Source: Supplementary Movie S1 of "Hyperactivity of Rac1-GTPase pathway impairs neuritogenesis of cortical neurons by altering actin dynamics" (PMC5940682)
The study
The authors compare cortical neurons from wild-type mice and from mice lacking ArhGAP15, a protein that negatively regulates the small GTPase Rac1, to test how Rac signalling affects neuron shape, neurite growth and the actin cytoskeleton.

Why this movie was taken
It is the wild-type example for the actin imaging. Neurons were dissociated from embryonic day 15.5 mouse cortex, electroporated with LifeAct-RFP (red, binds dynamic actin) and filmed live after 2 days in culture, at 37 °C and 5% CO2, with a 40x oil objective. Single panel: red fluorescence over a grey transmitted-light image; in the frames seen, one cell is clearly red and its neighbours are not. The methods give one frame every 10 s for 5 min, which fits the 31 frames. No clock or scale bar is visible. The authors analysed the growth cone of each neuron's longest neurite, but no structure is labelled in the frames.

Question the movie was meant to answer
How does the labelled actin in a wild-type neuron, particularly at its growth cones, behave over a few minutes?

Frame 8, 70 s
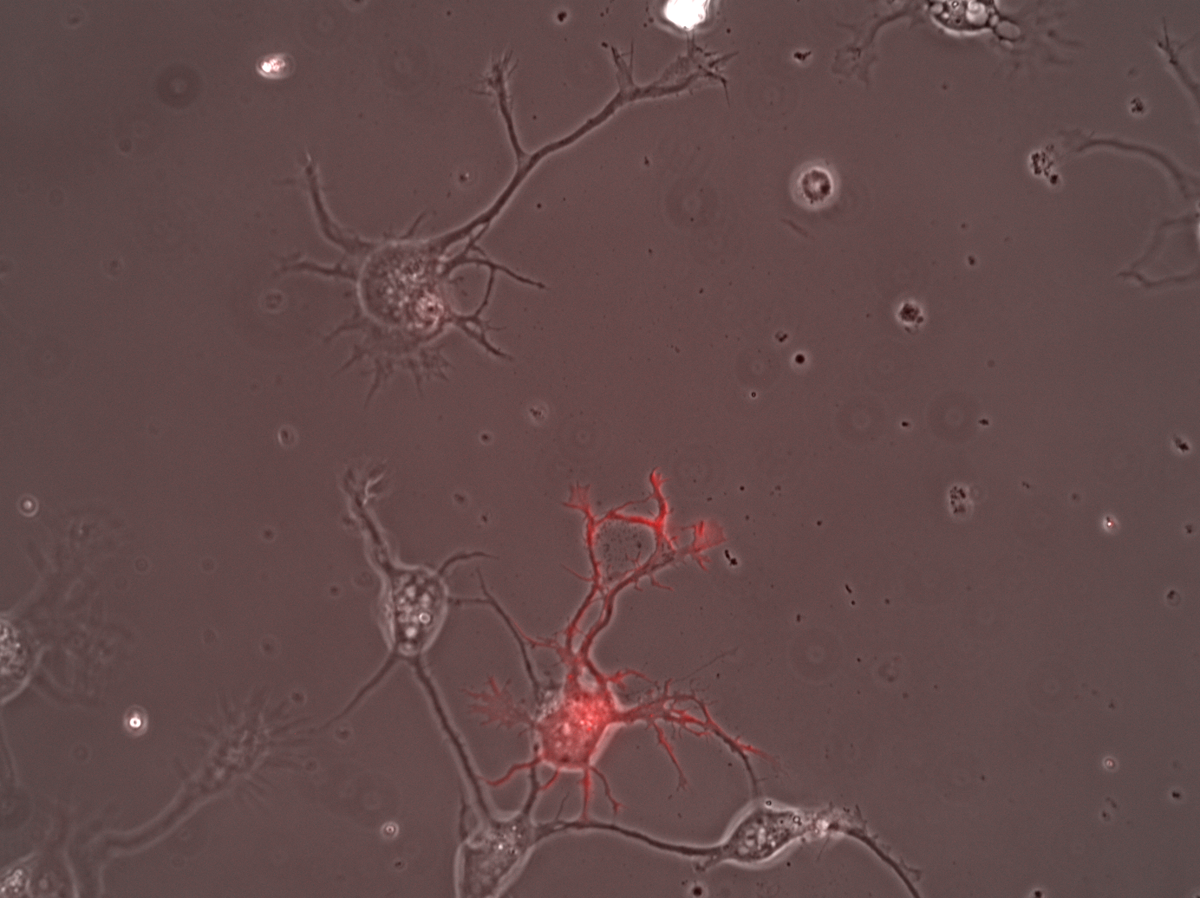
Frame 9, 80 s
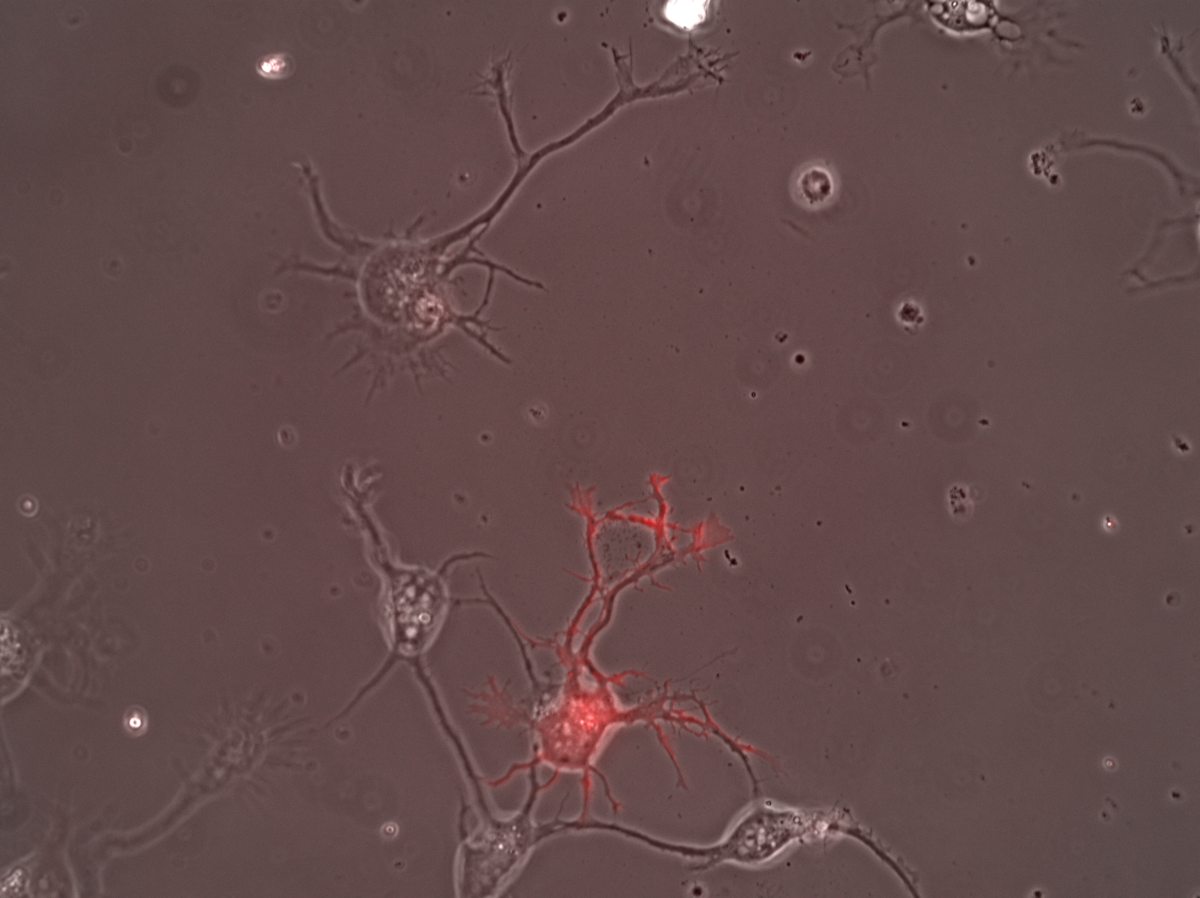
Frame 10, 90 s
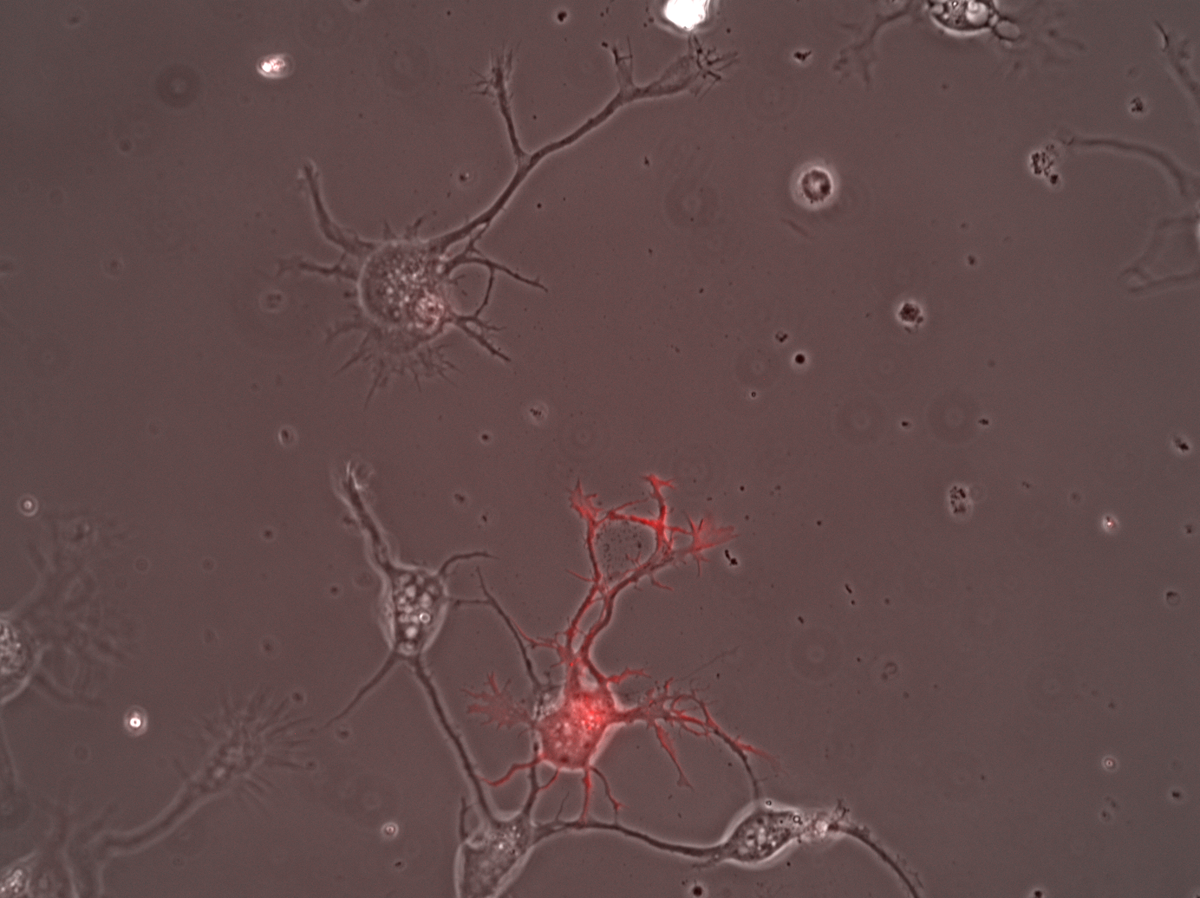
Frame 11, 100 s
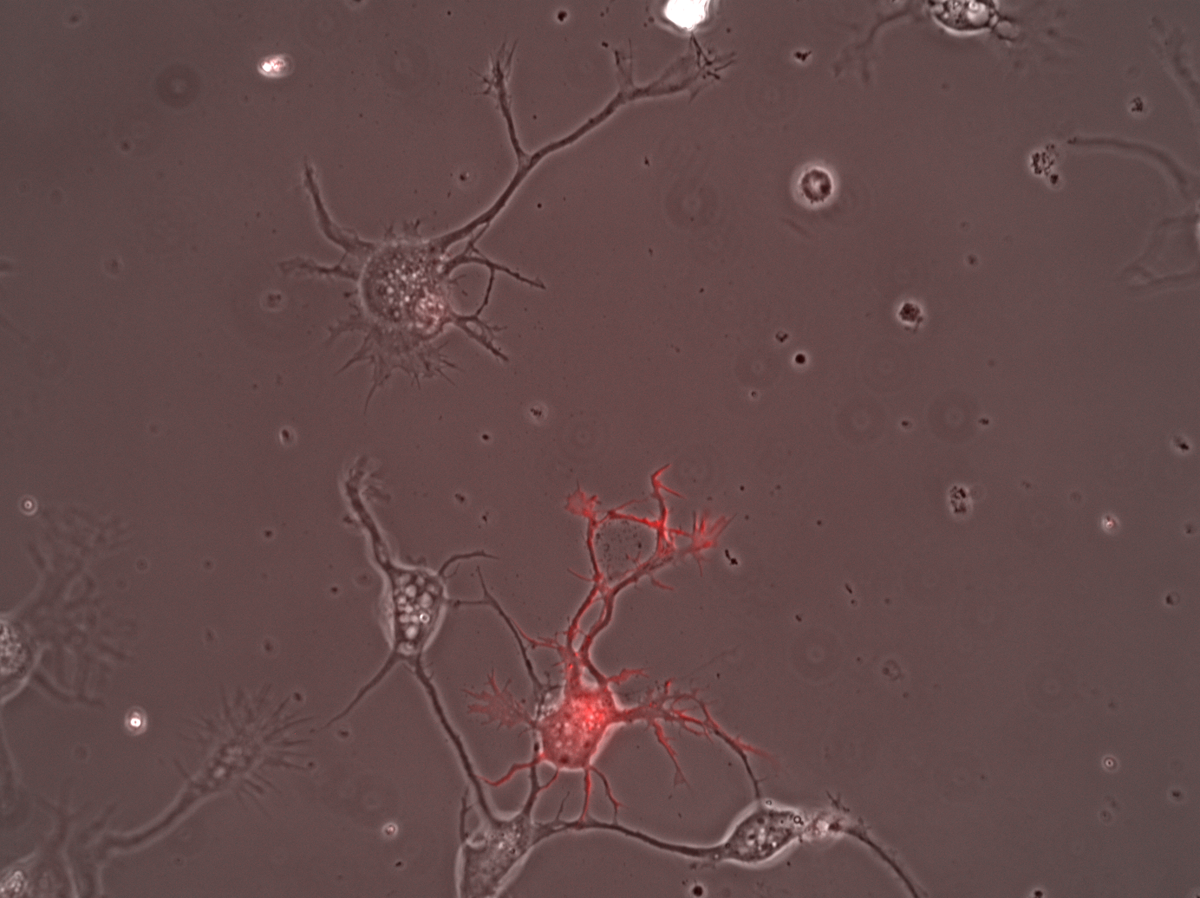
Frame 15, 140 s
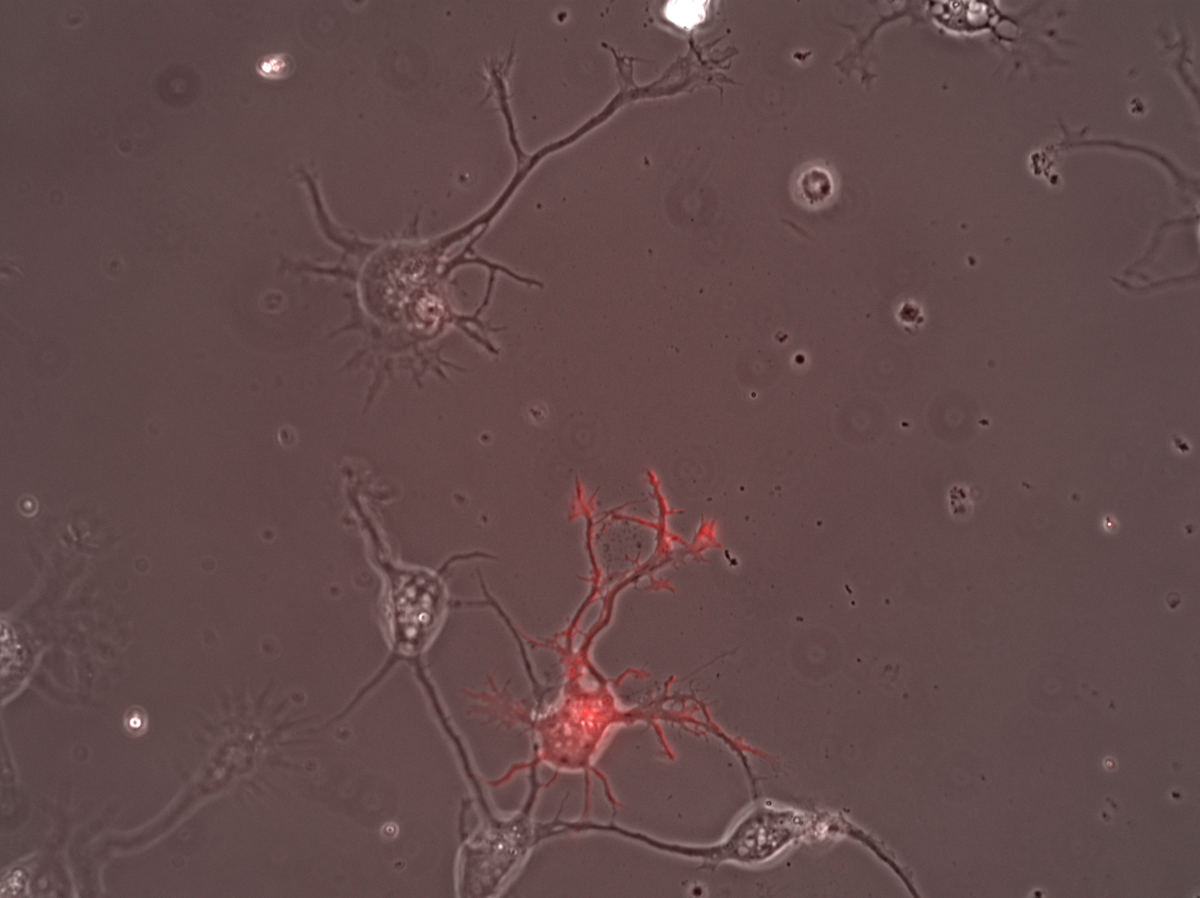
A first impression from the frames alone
One process moves its main actin-rich connection from one sister neurite to another. Seen: up to about 70-110 s the strongest LifeAct-RFP link at this base is the bridge to the third process. A strand to the outermost cone is continuous by 80 s and thickens by 140 s while the bridge thins. By about 200 s an actin web fills the corner with the outermost shaft, which the notes report as gaining LifeAct-RFP. Inference: the process may be re-anchoring from one neurite to the other by strand zippering, tension transfer or local assembly. That would be architectural remodelling within 2-3 min, unlike the reversible tip cycles. A membrane connection may have existed on both sides throughout, so only the actin may have moved.

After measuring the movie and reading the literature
Actin shifts between links at a neurite fork
In one cultured mouse neuron, the actin-rich link from a branch to one neighbour thins and dims while a new finger-like strand joins the branch to its other neighbour and slides into the fork, but the branch stays rooted on the same neurite throughout.

This is one event in one wild-type cell. The one other movie, a knockout, has a similar actin-rich link between branches, but it stays still for five minutes. No membrane marker, microtubule label, depth stack or force measurement is available, so the cause is untested. The coupling test that could be run came out against direct transfer of actin.

The middle tip is a short branch standing on the shaft that ends in the outermost cone. A side bridge links its base to the left-hand neurite. The first reader proposed that this process moves its main actin-rich connection from the left to the outermost neurite. The actin change is real; a change of anchorage is not shown.

The bridge keeps strong LifeAct until frame 11, then falls to less than half, and becomes thinner in phase. It is still a thin line at frame 31. The link next to it does not fade likewise, and drift and exposure are too small to matter. On the other side, a strand between the branch base and the outermost cone is absent before about frame 7-8 and clear in both channels by frame 10. Filopodia enter that gap just before. It then slides toward the fork at 1.35-2.13 pixels per frame while the same tracker finds two neighbouring links nearly still. It merges at frames 19-21, when the corner web is over three times its starting brightness.

The branch base is visible on the right-hand shaft in 31 of 31 frames. So one existing link weakened and one new contact was absorbed into a fork that already existed. I infer rearward actin flow or adhesive zippering of a filopodium held at both ends.

Several measurements speak against a linked handover. Frame-to-frame changes in bridge and corner are uncorrelated at every lag tried. The level correlation does not put the corner later. The branch base is bright before the bridge dims. The shaft brightens before the strand is complete, and the outermost cone hardly brightens. Independent local events fit best.

The paper reduces these movies to growth-cone averages and does not describe such links. The nearest opened work is on fly actin blobs that split and turn at branch points; zippering, filopodial contacts and lateral filopodial shifts are also known. Nine searches found no paper with this exact combination, but a single example of known behaviours is of modest interest.

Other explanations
A. The process truly re-anchors from one neurite to the other: about 7%. For: the bridge loses red and phase depth, most at its branch end. Against: the branch already sits on the right-hand shaft in 31 of 31 frames, and a thin bridge remains at frame 31. 'Partial weakening of one link' is supported; 'moved' is not. Microtubules unseen.

E. Strand and branch only overlap at different heights: about 10%. For: widefield, no z. Against: strand sharp in phase and red, moves with the branches, ends in a shared web.

F. Bleaching, exposure or drift: under 3%. 

Remainder (about 5%): other. 

Mechanisms within the best description (shares of it): 
B. Independent local events (bridge disassembly plus ordinary filopodial reabsorption): about 60%. For: no frame-to-frame coupling; filopodia come and go all over the cell. Against: the coincidence within 2-3 min. 
C. One F-actin patch leaving the middle branch and dividing at its base: about 25%. For: middle branch falls from 75 to 21 by frame 12; smoothed maxima run middle (frame 2), bridge (9), base (11), corner (21). Against: base is already 61-70 at frames 4-6, bridge is a plateau rather than a sharp peak, differenced signals are uncorrelated, and LifeAct cannot separate transport from local assembly. 
D. Tension transfer from bridge to strand: about 15%. For: the two are nearly collinear at frames 9-17. Against: the bridge barely moves when the strand merges; no recoil data.

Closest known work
NEAREST: PMC6168249 (opened), actin blobs in fly dendrites: LifeAct clusters move both ways at 1.4 um/min, split, and turn at branch points from terminal to mother dendrite. Same: slow actin redistribution around a fork. Differs: in vivo fly; no captured filopodium swept into the fork. 
PMC5478281 (opened), axon zippering: vertices move 0.3-2 um/min, loops close, lateral protrusions attach to nearby axons and pull. Same: steady closure toward a vertex at similar speed. Differs: shafts of axons, not a filopodium with actin label. 
PMC3788765 (opened): transient dendritic filopodia-filopodia contacts in hippocampal culture. Same: filopodial links between neurites. Differs: 30-min imaging; no sweep in the passages read. 
PMC9068697 (opened): growth-cone filopodia shift laterally and kink; actin flows rearward. Differs: no tether to a sister branch. 
PMC8714070 (opened): stability of branches by precursor type; context. 
PMC5741660, PMC4805541 (abstracts only): actin waves from base to tip. 
LEFT AS NEW: only the combination, one filopodial contact between sister branches swept into the fork while the opposite bridge dims, in one cell.

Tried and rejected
Change of parent neurite: not supported. 
Only actin moving in a pre-existing strand: not supported; no strand in phase before about frame 8. 
Bleaching, exposure, drift: rejected. 
Bridge-to-corner transfer: not supported by differenced correlations at lags 0-5; likewise middle branch or base against bridge, corner or cone, apart from isolated values up to 0.42 among many tests. 
Fixed-end pivot: strand angle goes 18, 10, 31, 21 degrees and both ends move. Constant-speed rigid slide also fails, since the speed differs along the strand. 
Corrections to my first draft: the value I called 'distal cone rise 28.5 to 39.4' was the shaft, and the cone is nearly flat; 'bridge phase darkness back to start' came from a fixed box including other structures, and the followed bridge stays thinner. The path in a check can leave the bridge at its right end in late frames, so a check is used; its own last pixels are unreliable in frames 24-31 and were checked by eye and column. 
Repeat in the knockout movie: none.

